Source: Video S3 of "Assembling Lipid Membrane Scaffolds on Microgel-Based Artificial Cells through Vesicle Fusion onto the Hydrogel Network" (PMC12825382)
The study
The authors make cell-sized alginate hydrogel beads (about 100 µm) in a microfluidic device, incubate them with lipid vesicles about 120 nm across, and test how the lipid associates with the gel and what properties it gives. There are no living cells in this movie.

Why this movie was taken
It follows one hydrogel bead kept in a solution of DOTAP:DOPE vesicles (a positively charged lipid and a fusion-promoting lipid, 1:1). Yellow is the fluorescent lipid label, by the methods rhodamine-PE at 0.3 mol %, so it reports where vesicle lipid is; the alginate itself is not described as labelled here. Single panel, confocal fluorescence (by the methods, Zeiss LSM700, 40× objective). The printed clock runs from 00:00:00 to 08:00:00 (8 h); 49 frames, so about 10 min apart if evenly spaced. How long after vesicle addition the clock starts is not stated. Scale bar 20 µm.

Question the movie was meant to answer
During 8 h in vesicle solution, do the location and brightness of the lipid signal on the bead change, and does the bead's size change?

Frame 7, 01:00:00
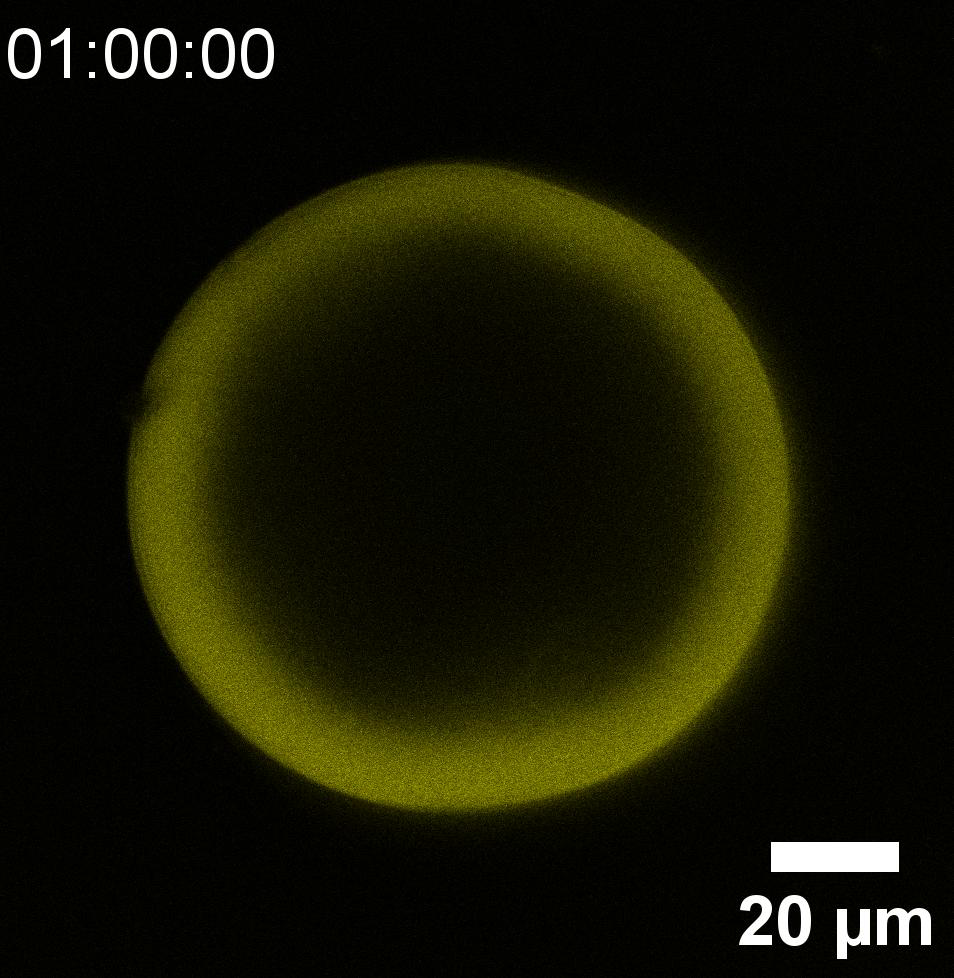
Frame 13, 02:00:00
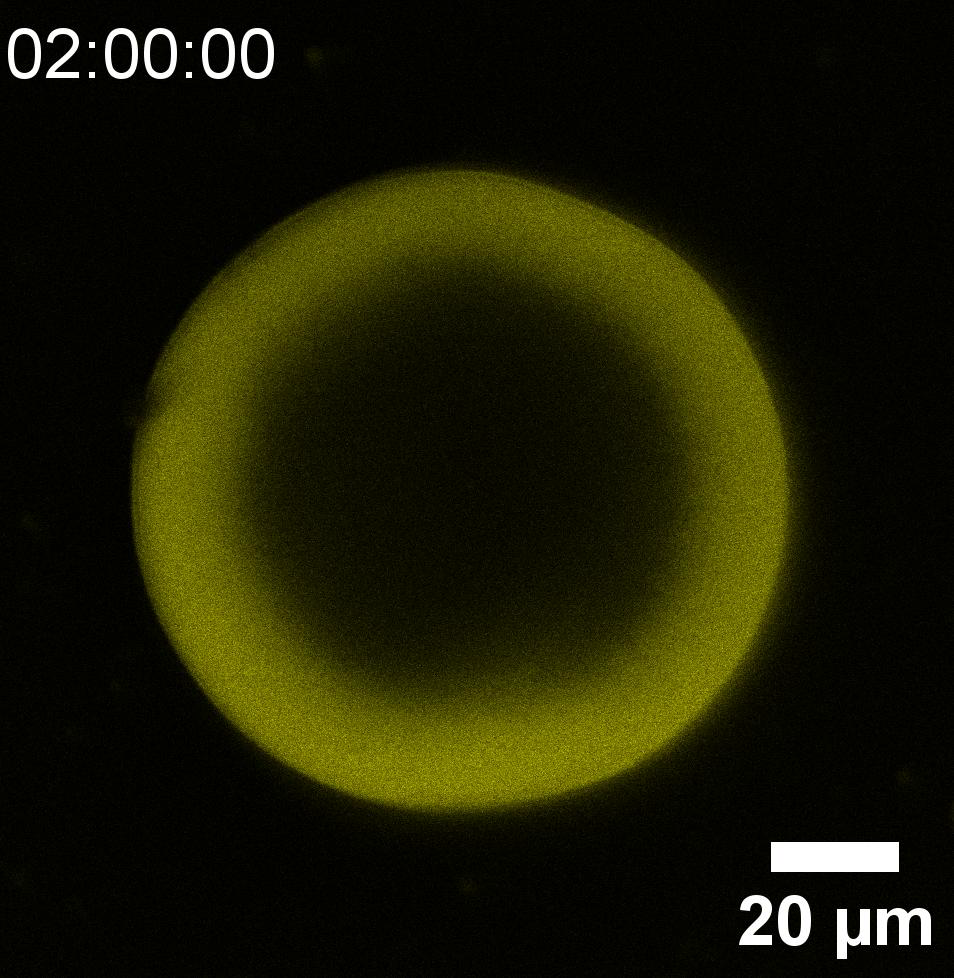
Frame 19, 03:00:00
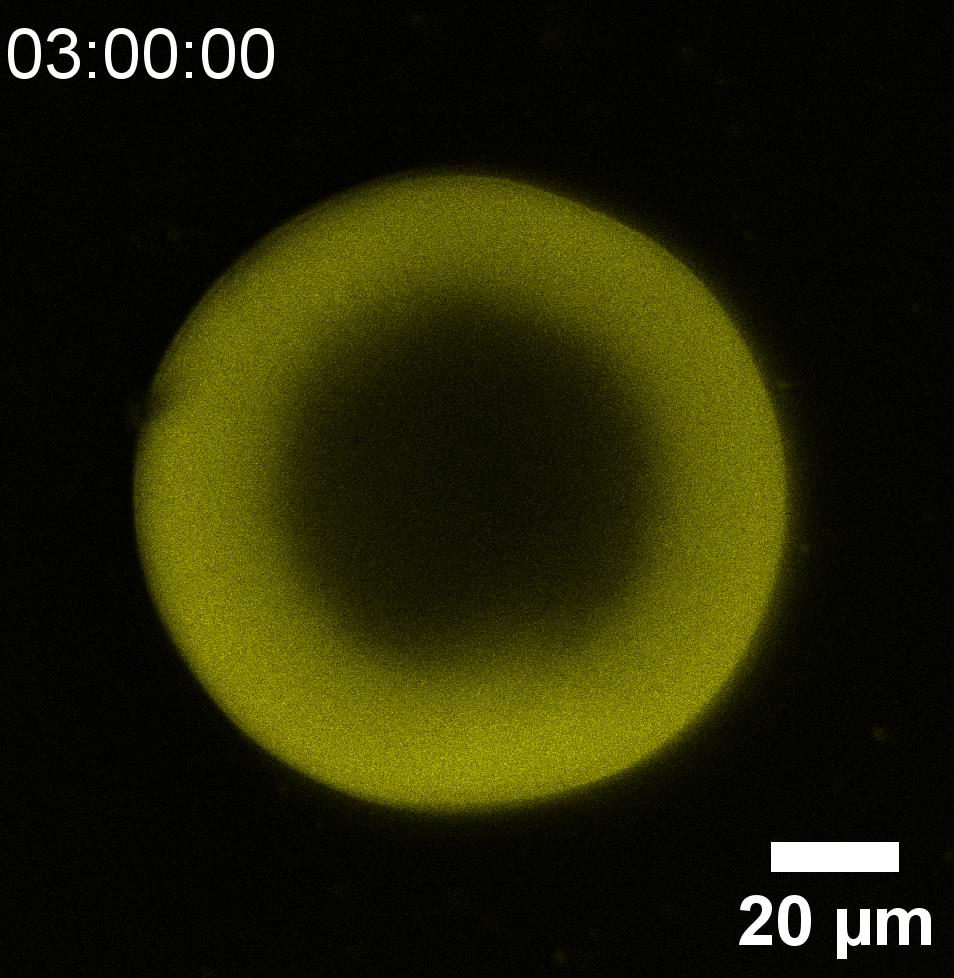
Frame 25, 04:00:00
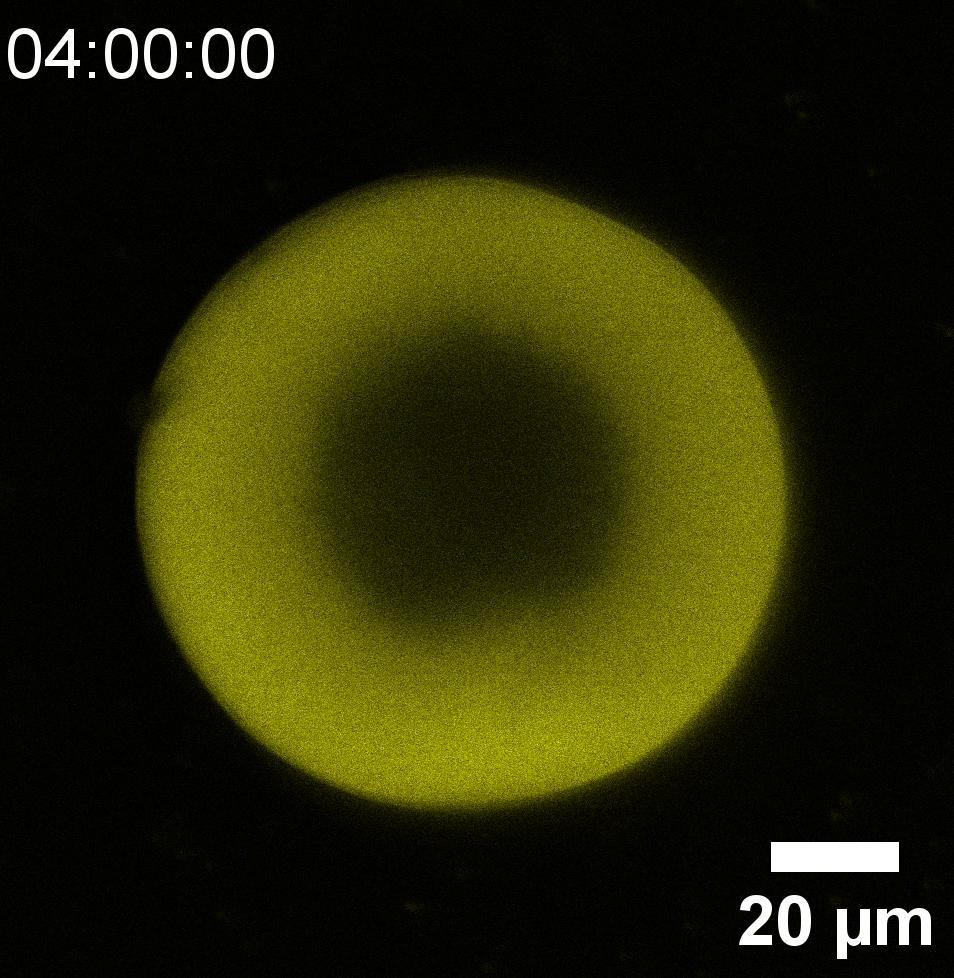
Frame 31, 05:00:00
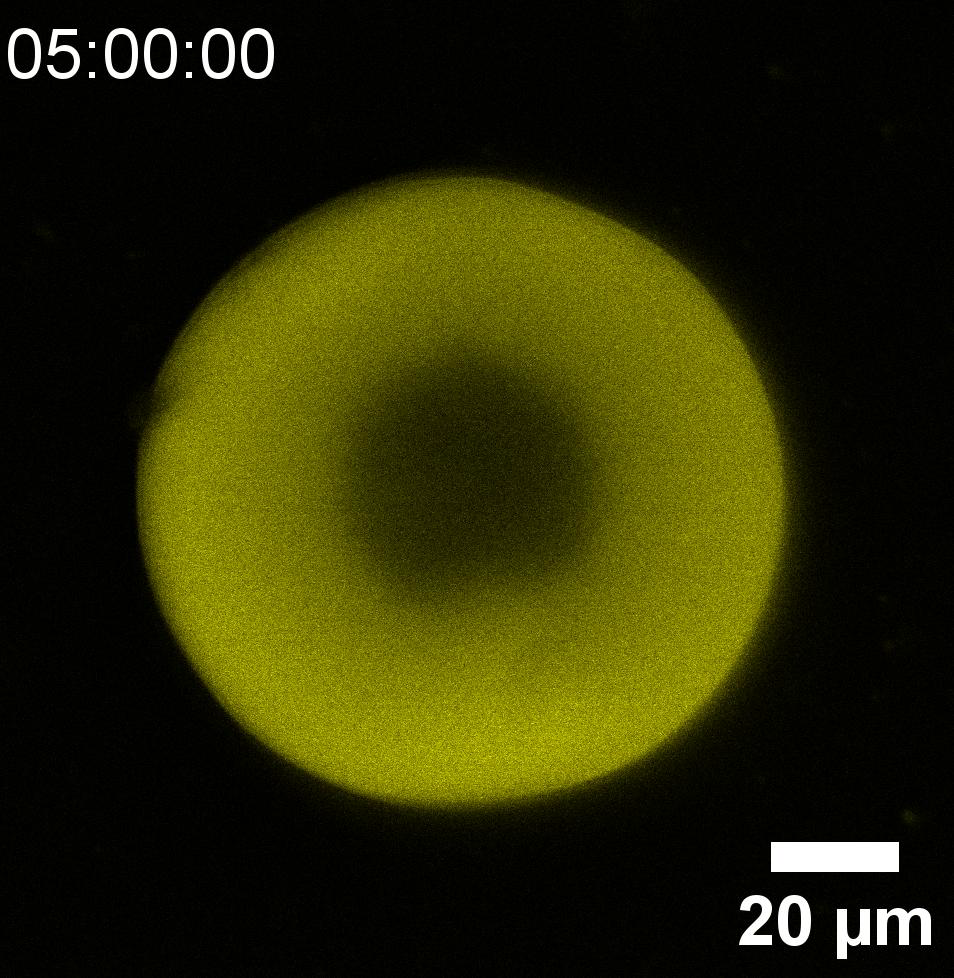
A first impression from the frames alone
One radial sector lets lipid in early, dents the core for hours, then shows a faint darker streak once loaded. Seen: from about 10 to 50 min, a diffuse tongue of rhodamine-PE signal reaches further inward in this sector than beside it. From about 2 h the lipid-poor core has an indentation facing the same sector, which persists as the front moves many micrometres inward. From about 4.5–5 h a thin oblique darker streak shows in the loaded gel there and stays in place to 8 h. The notes describe the indentation but not the early tongue or the streak. Established: diffusion tends to smooth dents in a front, so a lasting one suggests a fixed local cause. Inference: a seam of looser, alginate-poor gel could explain all three, because it would carry lipid faster but bind less of it. Main alternative: a lipid-coated fold or dent above or below the plane adds out-of-focus light early and casts a shadow later.

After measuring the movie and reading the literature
Faint flaw in gel bead admits lipid early
A thin streak inside this gel bead is faintly brighter with lipid than its surroundings from about 10 minutes and faintly darker once the gel is loaded; four of five beads have such dark streaks, but only two clearly show the change from bright to dark.

Positively charged, fusion-prone vesicles load this alginate bead with lipid from the outside inward. The first reader noticed one sector where lipid reached in early, the lipid-poor core was dented and a faint dark streak appeared later. All three are in the pixels; their cause is not tested, because there is no z-stack, labelled alginate or dextran for this bead.

The tongue is real: 15-25 µm below the rim this sector carries nearly twice the signal of the opposite side in the first hour. After the first frames it grows nearly in proportion to rim loading, so light from a coated surface just outside the plane could contribute.

The dent is at most about 1.8 µm and is present from 10 min. It faces a flattened part of the outline, and front and outline shapes are correlated in all five beads examined. Yet the outline accounts for only 20-37% of the dent, and a stronger flat elsewhere gives a smaller one. What remains, 0.5-0.7 µm, is only about 1.5-1.8 SD above scatter. Neither shape alone nor a local fast path is established.

The streak is the most informative part. It lies 28 µm from the centre and is nearly tangential. The same spot is 5-14% brighter than its surroundings from 10 min to about 2 h, beyond all rotated controls. It is clearly darker from about 3 h 50, settling at about -4% to 8 h; in between it cannot be told from controls or only barely. In Video S2, three of four beads have dark streaks. One clearly changes from bright to dark, one is suggestive, and one is dark from frame 2, against the idea. So the reversal is clear in two of five beads. In bead 4 brightness is lost before the front reaches the streak, which also goes against a simple account.

I favour, at about 0.5, a narrow gel-poor gap open to the solution: a crack or the tip of an infolded face. Its coated walls would shine first, and its lack of lipid-binding gel would look dark later. The arc bulges inward with haze rimward, like the concave facet in Video S4. A looser seam or an optical effect from a nearby fold remains possible.

The paper shows this bead in Fig. 3B and Fig. S9 without remarking on these features in the parts I read. Early entry along cracks is known in feldspar. What is left as new is modest: two gel beads in which a fixed flaw is first lipid-bright, then lipid-poor.

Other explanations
1) Seam of looser, alginate-poor but continuous gel (first reader). For: predicts early entry and later lower signal; most of the dent is left after the outline; bead 4's streak is radial. Against: here the streak is a nearly tangential arc, not a radial channel. Not separable from a gap without labelled alginate. About 0.25.
2) Optical effect: lipid-coated fold or debris near but outside the plane giving early light and later shadow. For: haze nearly proportional to rim loading after the first frames; faceted beads; loss of brightness before the front arrives in bead 4. Against: the streak stays a few µm wide, while an object tens of µm away should cast a broad shadow at 40x (inference; NA not found). About 0.15.
3) Different flaws that merely look alike across beads (small lipid-poor inclusion in bead 3, fold or crack elsewhere). About 0.05.
4) Noise or display artefact: against, late streaks are many control SDs deep and fixed for hours. About 0.02.
5) Crack made by lipid-driven shrinkage: against, line visible at 10 min. About 0.03.
6) Dent only: facet geometry. Supported as a contributor, not as the whole cause; explains neither line nor streak, and the outline-front correlation falls with time (S3 0.67 to 0.36; bead 2 0.93 to 0.29).

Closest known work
Nearest opened: PMC12825382 (source; passages and figures): same bead and average penetration; morphology blamed for variation between beads. Left as new: the within-bead early line and late dark streak, with a clear reversal in 2 of 5 beads.
PMC9064859 (passages opened): crack flanks in feldspar act as extra exchange surfaces with diffusion halos. Same principle of early entry along cracks; differs in material, exchange-caused cracks and no bright-to-dark reversal.
PMC6318628 (passages opened): lipid-coated PNIPAM beads; no penetration time-lapse or flaws in the passages read.
PMC8611912 (passages opened): alginate particles from droplets can be deformed or collapsed; no lipid entry.
PMC7558656 and PMC12806215 (listings only): amphiphile uptake by opposite-charge gels; cracks speeding entry in battery particles.

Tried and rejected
Dent as wholly a facet effect: I first read it so, then withdrew it, since the outline removes only 20-37% and a stronger flat gives a smaller dent. Dent as proof of fast entry: not accepted either, the residual is only about 1.5-1.8 SD. Simple radial seam: does not fit this streak's direction, though bead 4's is radial. Streak appearing only after 4.5 h: rejected; bright from frame 2 and clearly dark from frames 24-28. General claim that reversal coincides with the front: rejected because of beads 3 and 4. Shrinkage moving fixed masks in Video S2: rescaled to bead radius per frame; beads 1 and 4 unchanged, bead 3 still without a reversal. Notch as cause: not supported, about 130° away. Half-depth by sector is a poor dent measure, since 150-210° is as deep without a dent. The first segmentation of frame 1 took in background and was not used for size.

